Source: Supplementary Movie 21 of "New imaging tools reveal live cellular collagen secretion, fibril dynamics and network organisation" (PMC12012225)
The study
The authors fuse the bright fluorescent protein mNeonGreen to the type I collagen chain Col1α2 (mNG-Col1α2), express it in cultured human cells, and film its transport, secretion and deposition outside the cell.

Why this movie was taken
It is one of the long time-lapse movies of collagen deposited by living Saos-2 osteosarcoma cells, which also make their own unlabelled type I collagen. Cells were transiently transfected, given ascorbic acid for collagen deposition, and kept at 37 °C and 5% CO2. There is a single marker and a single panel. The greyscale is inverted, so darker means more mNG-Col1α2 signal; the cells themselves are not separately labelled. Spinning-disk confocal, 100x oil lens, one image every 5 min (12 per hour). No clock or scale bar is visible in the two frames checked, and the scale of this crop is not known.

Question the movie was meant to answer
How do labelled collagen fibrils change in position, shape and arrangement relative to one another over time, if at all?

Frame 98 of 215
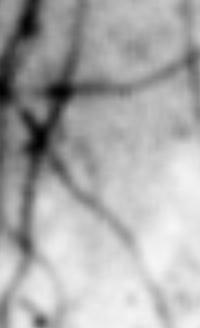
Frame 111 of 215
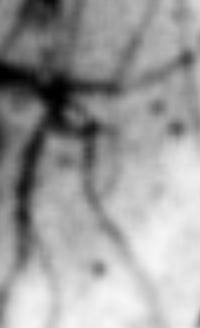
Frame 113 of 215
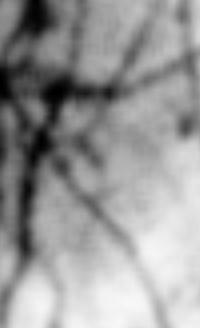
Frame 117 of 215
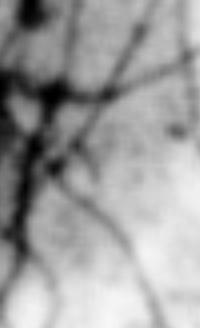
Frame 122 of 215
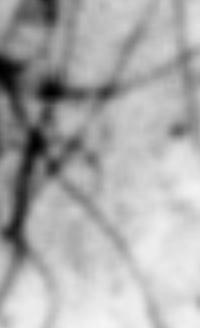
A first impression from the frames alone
The network collapses and recovers its layout almost completely, but one contact fails to re-form. Seen: at frame 111 node and branch point are one dense mass and the right leg's top is displaced and kinked. By frame 113 the earlier layout is largely back, except that the right leg now ends in a dense tip just short of the node; the gap is still there at frame 117. Inference: the framework behaves as an elastic network with fixed outer points that stored its shape, and the load cycle probably changed a single link. This would be a natural mechanical test showing elastic recovery of most links and slip of one. With 5-min sampling, the order of collapse and slip is unknown.

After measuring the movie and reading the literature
Collagen mesh jolts, recovers; joint not shown lost
In one movie, a small mesh of collagen fibrils was displaced in one five-minute frame and largely returned, with the questioned joint visible in the next frame; the apparent gap stood out only later, when a bright dot formed near it and a new strand grew in.

What is missing comes first: there is no z-stack, force measurement or faster sampling, so elasticity, cause and true attachment cannot be tested here. Everything below concerns one event in one movie.

Collagen fibrils laid down by cultured bone-tumour cells are pushed about, probably by the cells above them. The first reader saw a small mesh collapse at frame 111, recover by 113, and lose one contact. The collapse and return are real; the loss is not established.

Frame 111 differs from both neighbours in the right-leg window (0.16 and -0.01, while 110 and 112 match at 0.70). It ranks first of 213 there, though fifth in the whole field. The leg's top lies some 56 px, about 2.6 um, from where the node sits before and after, while the horizontal strand stays put and sharpness is unchanged. The central layout regains its earlier likeness by 113-114.

The decisive frame is 112, absent from the reader's stills. There the leg runs into the node, and its weakest point is darker than in all 13 of frames 98-110 (0.34 against at most 0.28). From 113 the gap value lies within its earlier range in 10 of 11 frames. The clear change is a spot 30-40 px down the leg, whose peak rises from 0.25 to 1.04. Against this reading, 5 of 13 earlier frames had a link above 0.15 and none of 11 later ones does, so delayed weakening is possible. Slip during the jolt is not supported.

A second process overlaps. A new strand appears at the upper right in 109, before the jolt, passes the bar by 113 and clearly reaches the spot at 115. The spot itself appears at 113, slightly earlier. The paper reports such maxima at crossings, some preceding the crossing. By 124-130 the leg meets the new strand rather than the node.

No lost contact after a jolt was found in five other movies. One, Movie 16, shows a kink in frames 35-37, with slower, partial return, also printed in Fig. 8A. The idea that kinks favour later maxima rests on two hand-picked events, and Movie 16's dark spot was partly there beforehand.

The nearest paper opened shows collagen fibrils bent by bone cells and straightening again; recovery from brief stress is known in collagen gels. The source paper mentions flexing over minutes. What is left is a small, well-resolved example of a known behaviour.

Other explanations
(a) Elastic network with stored shape and slip of one link during the load cycle. For: fast return. Against: the link is visible in 112; no force is measured; a framework held by a returning cell would look the same. The leg was not seen to stretch: 198 px in 111, against 202-222 in 98-110 and 205 in 112; 198 is slightly below all 13 earlier lengths, with a different start point. About 0.07. 
(b) Delayed weakening: the link failed between 112 and 114. For: 0 of 11 later frames exceed 0.15 against 5 of 13 earlier, and the lower gap/peak ratio. Against: 10 of 11 later gap values lie in the earlier range, and the leg later meets a new strand. About 0.17. 
(c) Projection or focus alone. For: no z-stack; the mass in 111 is unresolved. Against: leg is sharp and continuous in 111. About 0.08 for the whole; it cannot be excluded for the gap. 
(d) Stage, splice or display artefact. Against: horizontal strand unmoved and strand appearance progressive. About 0.03.

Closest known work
Nearest: PMC6759523 (opened, passages). Fig. 3C: a GFP-collagen fibril in bone cells is straight, deformed by local cell motion, then straight again; fibrils are repeatedly distorted. Same: reversible distortion of cell-laid collagen. Differs: hours and larger scale. Left as new: only a micrometre-scale, one-frame example at a multi-fibril node. PMC5635002 (opened, passages): collagen gels almost fully recover from brief stress, not after long dwell; model with sliding and merging links. Same mechanism as the first reader's; differs: reconstituted gel with imposed load. PMC6414652 and PMC6472805 (search openings only): matrix recoil; irreversible remodelling in minutes. Source PMC12012225 (opened, passages): flexing, loops, crossover maxima.

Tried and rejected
Excursion scan as an event counter: rejected, it flags debris. Template-matched node shifts: limited to 12 px and the node changes form. Straight-corridor link score: affected by the halo of the bright node, replaced by traced paths; its companion profile does read a true gap in 111 (-0.22 across empty space). The traced gap value has the same halo near the node, so it is not proof of attachment. Traces in 106, 120 and 121 detour; their lengths were not relied on. The spot-in-box contrast of a check picks up the node edge in earlier frames (0.40-0.79) and does not separate 113-114 (0.75, 0.87) well; the spot's timing rests on the traced peak and on view. Whether the 111 leg top and later spot are the same material cannot be settled.

